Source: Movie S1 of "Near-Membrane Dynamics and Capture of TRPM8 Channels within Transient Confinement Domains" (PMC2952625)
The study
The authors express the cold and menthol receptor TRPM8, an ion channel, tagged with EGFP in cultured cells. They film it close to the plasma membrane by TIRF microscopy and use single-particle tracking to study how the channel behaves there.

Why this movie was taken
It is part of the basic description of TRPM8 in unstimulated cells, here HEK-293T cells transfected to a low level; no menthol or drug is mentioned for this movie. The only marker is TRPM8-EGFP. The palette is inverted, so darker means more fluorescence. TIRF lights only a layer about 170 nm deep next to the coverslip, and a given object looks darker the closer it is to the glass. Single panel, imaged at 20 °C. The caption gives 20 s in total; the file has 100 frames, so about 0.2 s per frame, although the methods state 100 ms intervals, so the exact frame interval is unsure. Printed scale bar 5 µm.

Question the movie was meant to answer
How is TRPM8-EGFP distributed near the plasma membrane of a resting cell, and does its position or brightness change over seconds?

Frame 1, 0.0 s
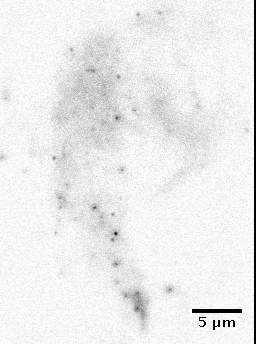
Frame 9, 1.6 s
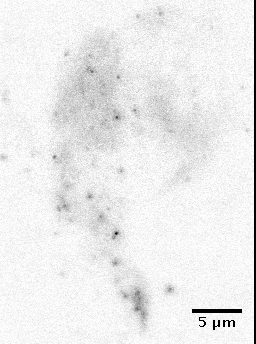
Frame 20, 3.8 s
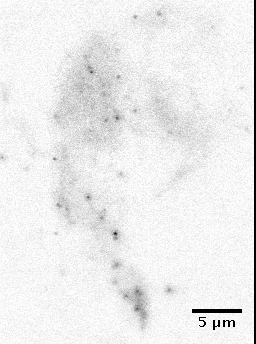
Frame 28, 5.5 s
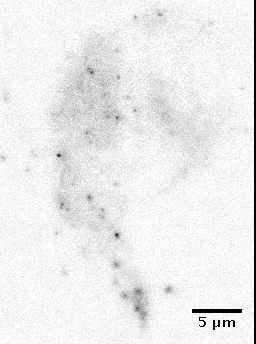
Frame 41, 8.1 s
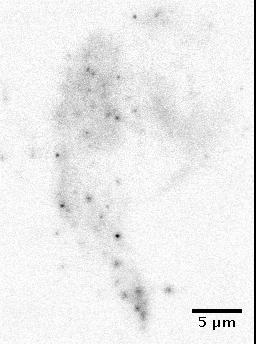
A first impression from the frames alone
TRPM8 carrier brightness appears to depend on where it sits within its small confinement zone. Seen in frames: this punctum wanders within roughly 1 µm for the whole movie. Its brightness seems to follow position rather than vary at random. It is dim at the outer edge of its zone (0-3.8 s), strong when it lies inward (5.1-6.3 s), weak during small outward excursions (6.7 and 8.1 s) and strong again inward (9.7-10.7 s). Later it dims when displaced away from the tapered end (14.7-15.4 and 17.0-17.2 s) and darkens when it returns (15.8, 17.6-18.2 s). The notes treat lateral shifts and brightness changes as separate bobbing. Inference: repeatable coupling would mean a fixed inclined path, a tether about which the carrier swings, or a spot where the membrane lies close to the glass. Free bobbing in depth would not give it. The displacements are only a few tenths of a µm and were judged by eye.

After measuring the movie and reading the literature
A TRPM8 spot's brightness follows its exact position
One spot of the cold-sensing channel TRPM8 at the edge of one cell dims and brightens about fourfold depending on where it sits, as if sliding along a fixed slope beside the glass rather than bobbing freely; most other spots did not show this.

What cannot be tested here comes first: no second TIRF angle, reflection image or cytoskeletal marker exists, so the cause of the effect stays open.

What is seen is clear but narrow. One TRPM8 carrier on the left margin of one resting HEK cell changes brightness 4.3-fold as it wanders about 1 µm. Sub-pixel fits in all 100 frames show that a plane in x and y explains 86% of its flux, against at most 57% for time-shifted or reversed data. The link holds after slow trends are removed (54% against 20%) and between successive frames (44% against 13%), at zero lag only. Return visits within 0.06 µm, over ten frames apart, differ by a median 9%, while shifted data give at least 17%; all these returns fall within one half of the track. A simulated constant spot does not reproduce the effect and two flickering spots would look wider. The first reader's observation is confirmed, and free bobbing does not explain this particle.

The mechanism is inferred. Diffuse fluorescence mapped while the carrier was elsewhere predicts its flux in early (r 0.78) and late frames (r 0.53), with almost the same slope. That fits a carrier hugging a membrane or cortex that slopes off the glass at the margin. But position alone predicts equally well or better, so membrane height is not singled out. A second margin carrier helps only in part: r 0.90 from frame 63, but not significant over its whole track (p 0.125), and its flux varies threefold at the same background level. An inclined microtubule remains possible, since TRPM8 carriers ride microtubules (PMC4742910). A tether fits less well because the zone relocates. Uneven illumination cannot be excluded.

Generality is not supported. Only 6 of 36 long tracks in Movie S1, the target included, and 0 of 8 in Movie S2 pass both tests; TRPV3 in S3 is too immobile to judge. Scale-bar text also passed and was excluded, a warning that the statistical test alone is not enough. One plane fitted to the first half predicts the second only at r 0.45.

The source paper (all six figures viewed) converts brightness to depth and relates depth to speed (Fig 4), but does not map brightness on lateral position. That surface shape distorts 2-D tracking is already known (PMC6325064). What remains new is one quantified example and a caution: near a cell edge, a carrier that brightens in TIRF may be moving sideways along a slope. Two-angle TIRF with reflection imaging and labelled microtubules would decide.

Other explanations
1. Fixed inclined cytoskeletal track (about 20%). For: TRPM8 carriers use microtubules (PMC4742910), whose TIRF height varies near cell edges (PMC4595625). Against: the spot covers a two-dimensional area. Not testable without a marker.
2. Tether about which it swings (about 10%). For: local confinement. Against: the zone relocates by about 0.5 µm and a quadratic term adds only 0.03-0.05 R2.
3. Uneven static laser illumination (about 7%). Against: the gradient lies at the cell margin. It cannot be separated from height, because background and puncta would share it.
4. Free bobbing independent of position (about 3%). Against: difference R2 0.44 against null maximum 0.13 and return pairs p 0.011.
5. Fitting bias on a background gradient (about 3%). Against: simulation, difference R2 at most 0.10.
6. Two fixed unresolved spots, one flickering (about 4%). Against: simulated widths mostly 2-3 px; measured x width 1.30-1.47. Vertical width rises to 1.4-1.5 px late, so a faint late neighbour is not excluded.
7. Moving cell edge or focus, or channels added and lost (together about 3%). Against: margin-band level against residual flux r -0.05, against flux differences -0.08; flux reverses within a few frames.

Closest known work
Nearest: PMC2952625 (source, opened). Same movie, intensity-to-depth conversion, confinement and a 3-D trajectory; new here is only the quantified, reversible brightness-position map in one punctum and its match to independent background.
PMC4742910 (opened by passage): TRPM8 carriers move on microtubules and many near-membrane ones stay intracellular, so brightening need not be fusion; no position-brightness map.
PMC4595625 (opened by passage): two-colour TIRF height of microtubules varies along the cell with membrane-glass contact near the edge; same physics, no single-carrier path.
PMC6325064 (opened by passage): surface topography distorts 2-D diffusion and can mimic confinement; simulation, no TIRF brightness.
PMC5482975 (opened by passage): 3-D vesicle motion along microtubules, by astigmatism.
Other search results were not opened.

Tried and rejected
Rejected by measurement: free bobbing, background-gradient bias, moving edge, two fixed flickering sources, duplicated frames.
Tried and not supportive: generality (6 of 36 S1, 0 of 8 S2); second punctum overall (p 0.125) and its x,y difference R2 (0.03); background beating plain position (it does not); one plane for the whole movie (r 0.45 forward); speed-intensity link (weak). Four further S1 tracks are scale-bar text: all were significant although they are not biology, so the shift test alone is not proof (compression or interpolation effects suspected), and they are left out of the 36. Negative case: bright, nearly stationary punctum (116,235), difference R2 0.00.

